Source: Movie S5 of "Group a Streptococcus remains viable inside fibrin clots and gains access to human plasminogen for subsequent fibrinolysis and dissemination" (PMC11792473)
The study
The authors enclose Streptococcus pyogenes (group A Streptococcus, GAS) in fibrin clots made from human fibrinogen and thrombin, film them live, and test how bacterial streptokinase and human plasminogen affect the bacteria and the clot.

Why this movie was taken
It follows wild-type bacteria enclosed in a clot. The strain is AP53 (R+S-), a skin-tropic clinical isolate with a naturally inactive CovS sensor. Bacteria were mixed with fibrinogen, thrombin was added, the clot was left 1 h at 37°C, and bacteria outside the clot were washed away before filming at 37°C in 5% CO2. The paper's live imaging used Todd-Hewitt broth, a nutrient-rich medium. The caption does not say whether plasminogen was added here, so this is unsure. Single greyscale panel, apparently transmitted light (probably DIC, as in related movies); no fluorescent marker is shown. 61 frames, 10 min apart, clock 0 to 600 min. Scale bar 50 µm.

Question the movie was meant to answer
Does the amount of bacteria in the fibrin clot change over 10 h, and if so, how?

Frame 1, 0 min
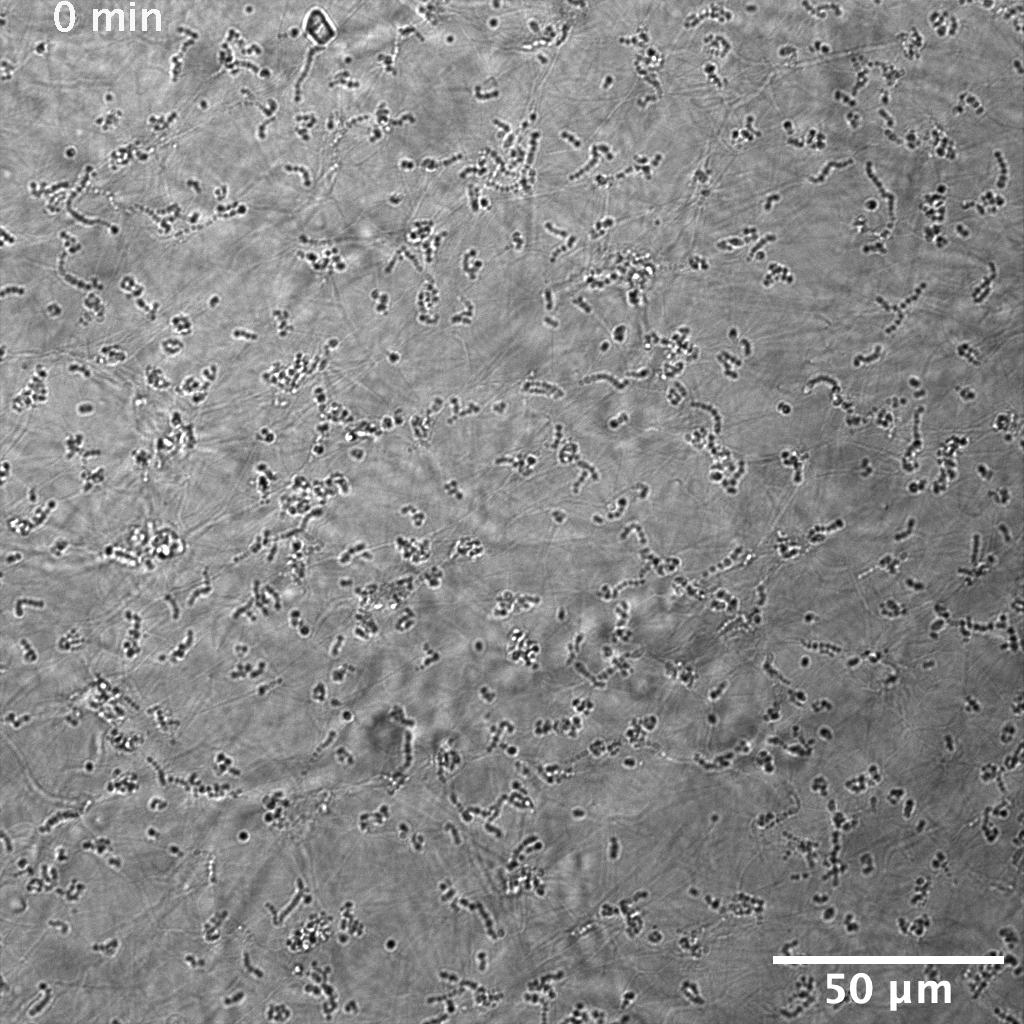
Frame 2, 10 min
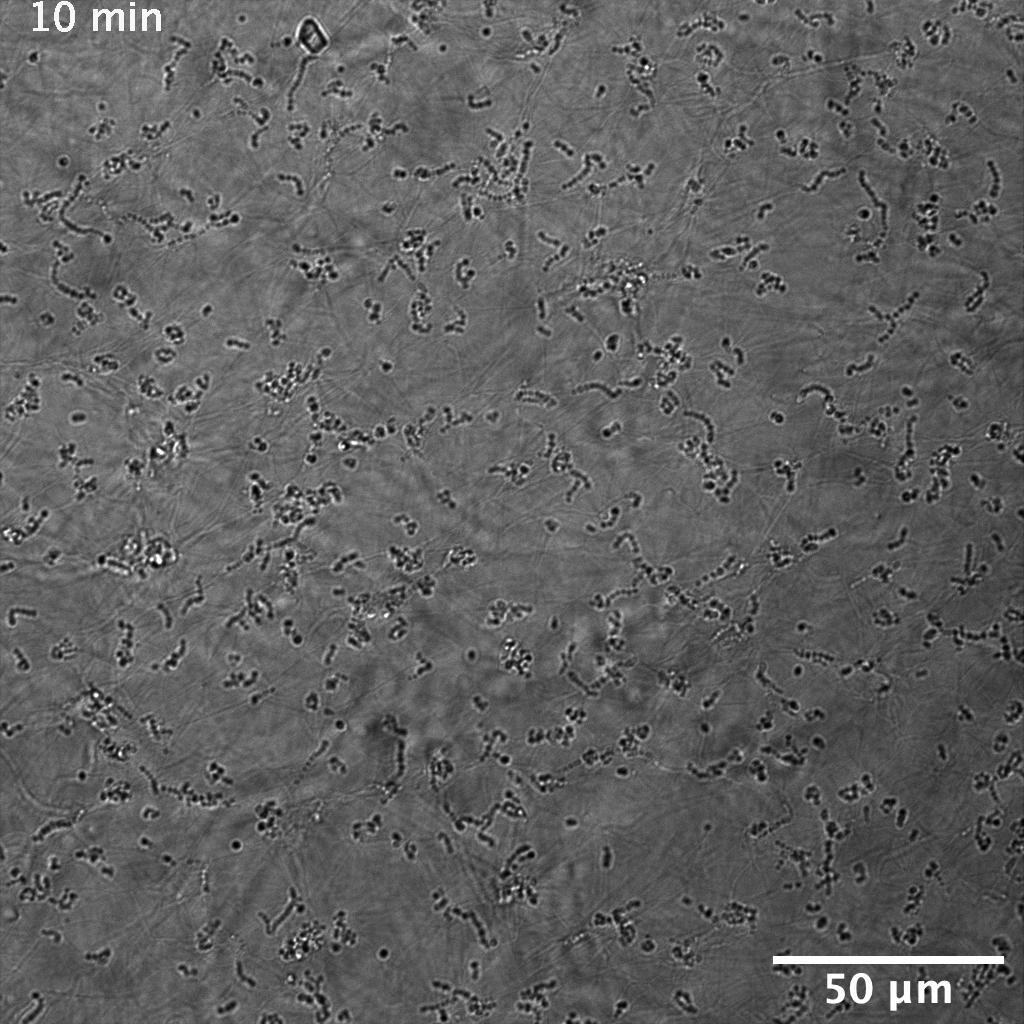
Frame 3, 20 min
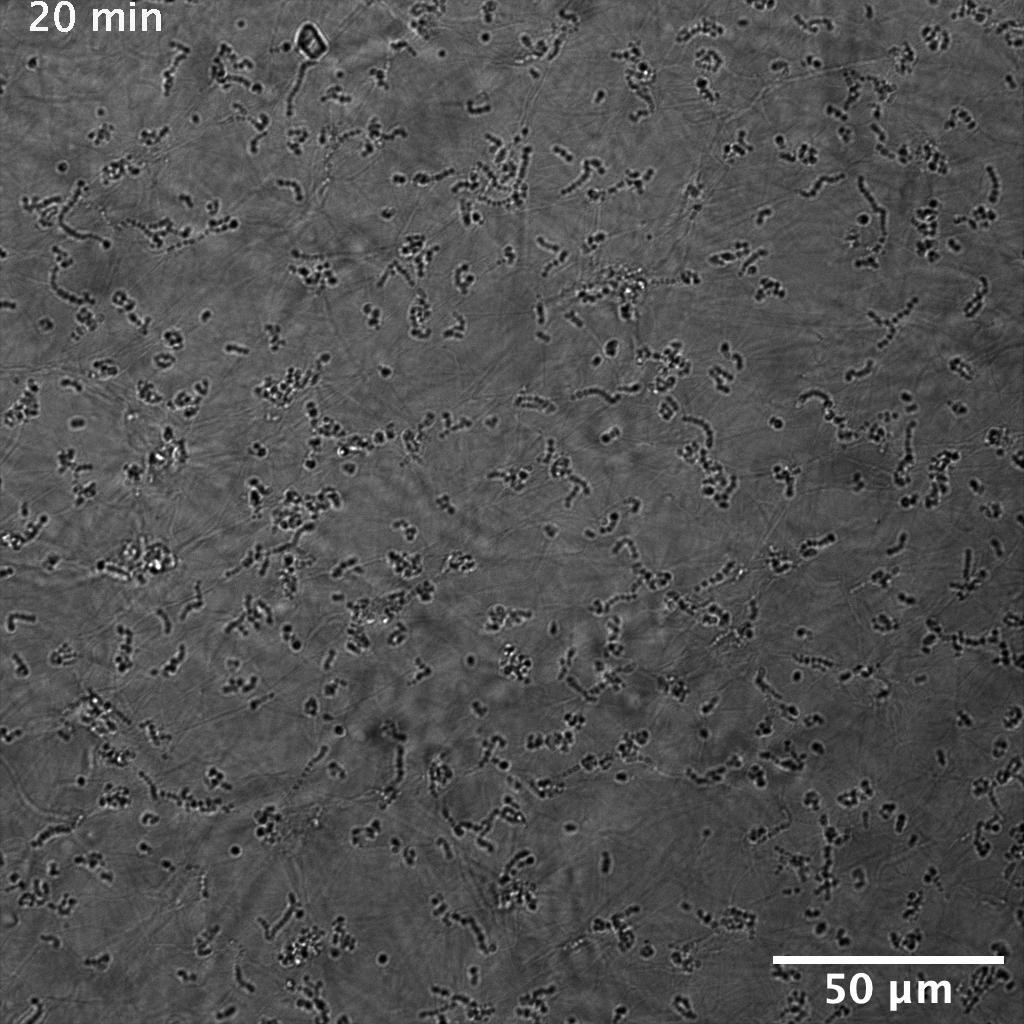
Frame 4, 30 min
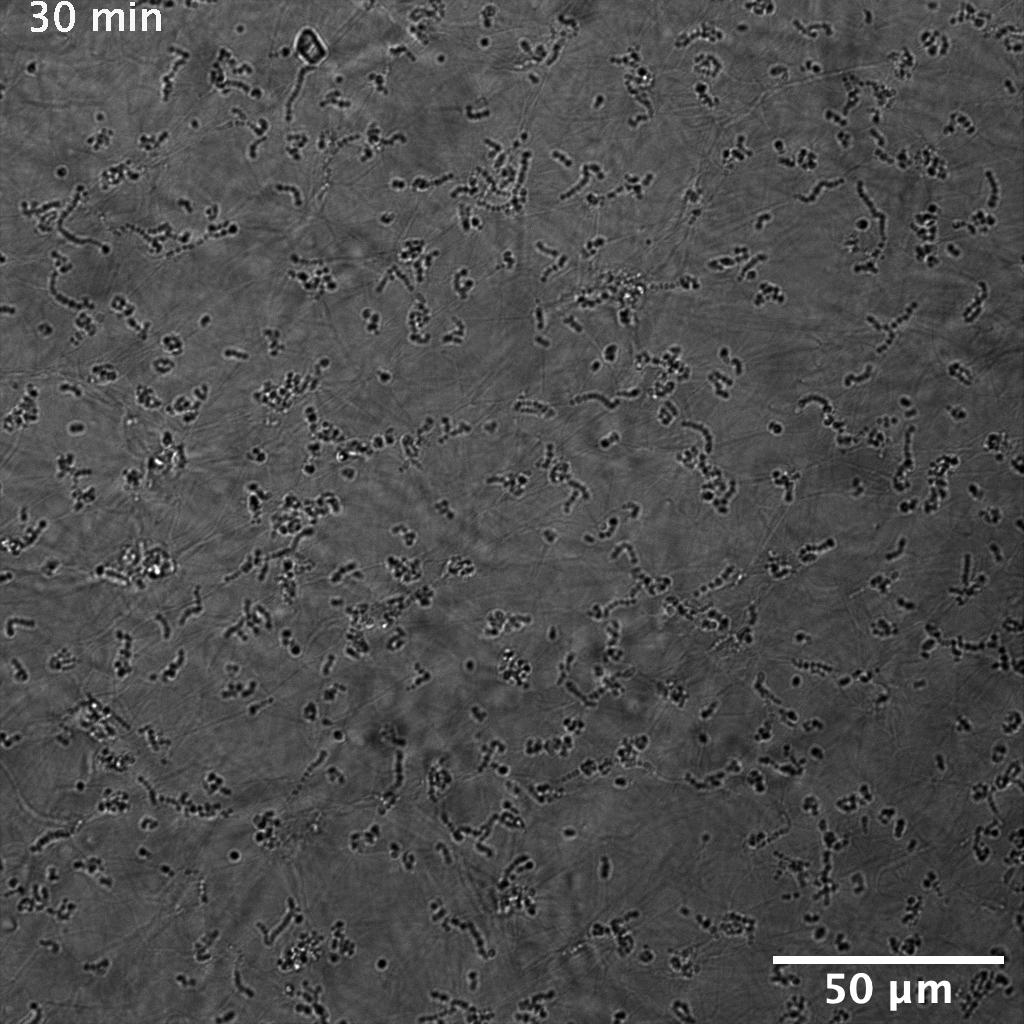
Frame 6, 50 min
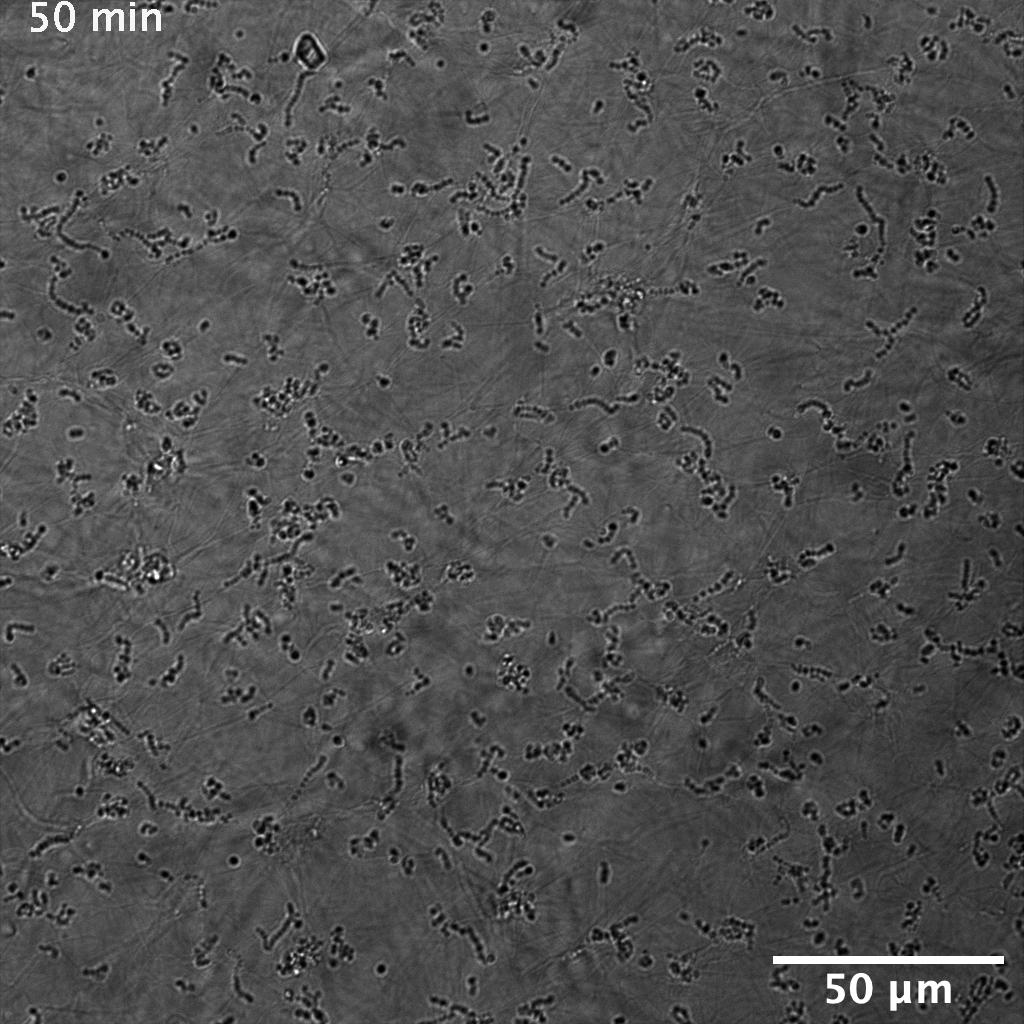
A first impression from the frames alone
Every visible GAS cell stays at a standstill for 10 h at 37°C. Seen: chains, clumps and lone cocci keep their forms and neighbours from 0 to 600 min, with no expanding microcolony. Established: GAS in rich broth usually doubles in well under 2 h after lag, so even one recovered cell should form an obvious cluster. Inference: an all-or-none stop affecting isolated and crowded cells alike points to a shared cause, such as loss of viability during preparation, unsuitable or inhibitory medium, light dose, or an arrest imposed by fibrin. The last would be new, because a sparse fibrin gel should not mechanically or nutritionally block division. The movie cannot separate dormancy from death.

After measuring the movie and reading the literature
Clot-trapped strep stop growing; authors already report it
Strep bacteria locked in a fibrin clot show no visible growth for about 10 hours, which is the source paper's own headline result; in two companion movies bacteria freed from the clot also show no obvious growth for 2.5 to 4.5 hours, so fibrin is not established as the cause.

Group A Streptococcus in this fibrin clot stands still. After drift removal, all 225 scored chains, clumps and small objects (of 365; the rest lay near edges) are recognisable at 600 min, with median area ratio 1.016 against frame 16; 9 of 225 exceed 1.3, balanced by shrinkage. No new object appears and covered area is flat from 180 to 600 min. The method detects artificial doubling of 9 of 214 objects. The first hour is optically unstable and rests on correlation and eye. This is one movie and one focal plane.

The stillness is the paper's own claim: abstract, Results, Discussion, Fig. S1 legend and this movie's caption say it, and the caption adds that plasminogen was absent. The Fig. S1 image could not be opened. Colony counts from sister clots argue against wholesale death but lack time zero, total cells and an unclotted control.

The cause was not tested. The needed control, unclotted cells from the same preparation in the same dish, is not described. The companion movies give a partial substitute, because plasminogen lets the bacteria dissolve their clot. In S1, between 390 and 540 min, 18 of 23 matched freed objects do not exceed 1.3 times their starting area; 5 do, in a last frame where contrast rises and new material has drifted in, and 21 of 44 could not be followed. The control found 18 of 22 doubled objects. In S2 the count failed, since large aggregates merge at threshold; by eye isolated chains and clumps are the same at 290 and 560 min, and total area falls from 0.120 to 0.104. The text says rapid growth follows escape; it is not obvious in either movie, and Fig. 1 prints only fibrin fluorescence to 360 min.

I therefore lean, at about even odds, to a cause shared by the dish: overnight cells held in PBS for about three hours before broth, or medium or light. Fibrin-imposed latency stays possible, because freed cells may need longer to resume and S1/S2 differ from S5 in plasminogen and probably dye. Microvessel movies suggest late overgrowth, unproven.

The nearest other paper opened followed streptococci in plasma clots for 1-2 h and measured survival. Ten searches were not used up, and only open papers were searchable.

Verdict: stillness confirmed and already published by the authors; fibrin as the cause is neither shown nor excluded.

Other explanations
(1) Fibrin-imposed reversible latency (the authors' view), about 30%. For: arrest in clots; colonies at 4 and 8 h (Fig. 3); RNA at both times. Against: no obvious resumption after dissolution in S1 and, by eye only, S2; no unclotted control described. Not excluded. (2) Death or sublethal injury of most cells in the filmed field, about 17%. For: looks the same in transmitted light; colony counts come from sister clots without a total cell count or time zero. Against: about 1e7 colony-forming units reported; clots in S1/S2 dissolved, though the enzyme could have been made earlier. (3) Growth hidden by focus, drift or a frozen movie, about 3%. Against: non-identical frames, tracking of 225 objects, positive control.

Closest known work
PMC11792473 (opened; the source): same result, same movie, attributed to fibrin. What remains beyond it is only a caution: its text says rapid growth follows escape, which is not obvious in S1 or S2. PMC6120194 (passages opened), nearest other: stationary-phase S. pyogenes AP1 in plasma clots under TH broth, 1-2 h, plating and live/dead stain; SIC-negative cells rapidly killed, wild type largely survived. Differs: plasma antimicrobials, other strain, no long film. PMC8230121 (passages opened): same group and strain, live imaging of clot dissolution; passages read report no in-clot growth arrest. Not opened, abstract openings only: PMC3257306, S. aureus forms microcolonies in fibrinogen-supplemented collagen gel; PMC10975399, S. pyogenes stationary phase and starvation.

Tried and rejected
Frozen or repeated frames: rejected. Growth masked by drift: rejected by tracking and synthetic doubling. Area rise in S5 frames 1-7: read as optical. Area rise in S3 frames 1-4: coincides with falling brightness in the frames shown, not separately tested. Per-object area in S2 after release: failed, aggregates merge at threshold and dim cells drop out, with and without contrast scaling. Per-object area in S1 before dissolution: unusable, fibrin texture segmented as objects, 32-49 above and 30-32 below the limits. A clear growth-positive movie in the same dish: none found; S6/S7 texture only suggestive.

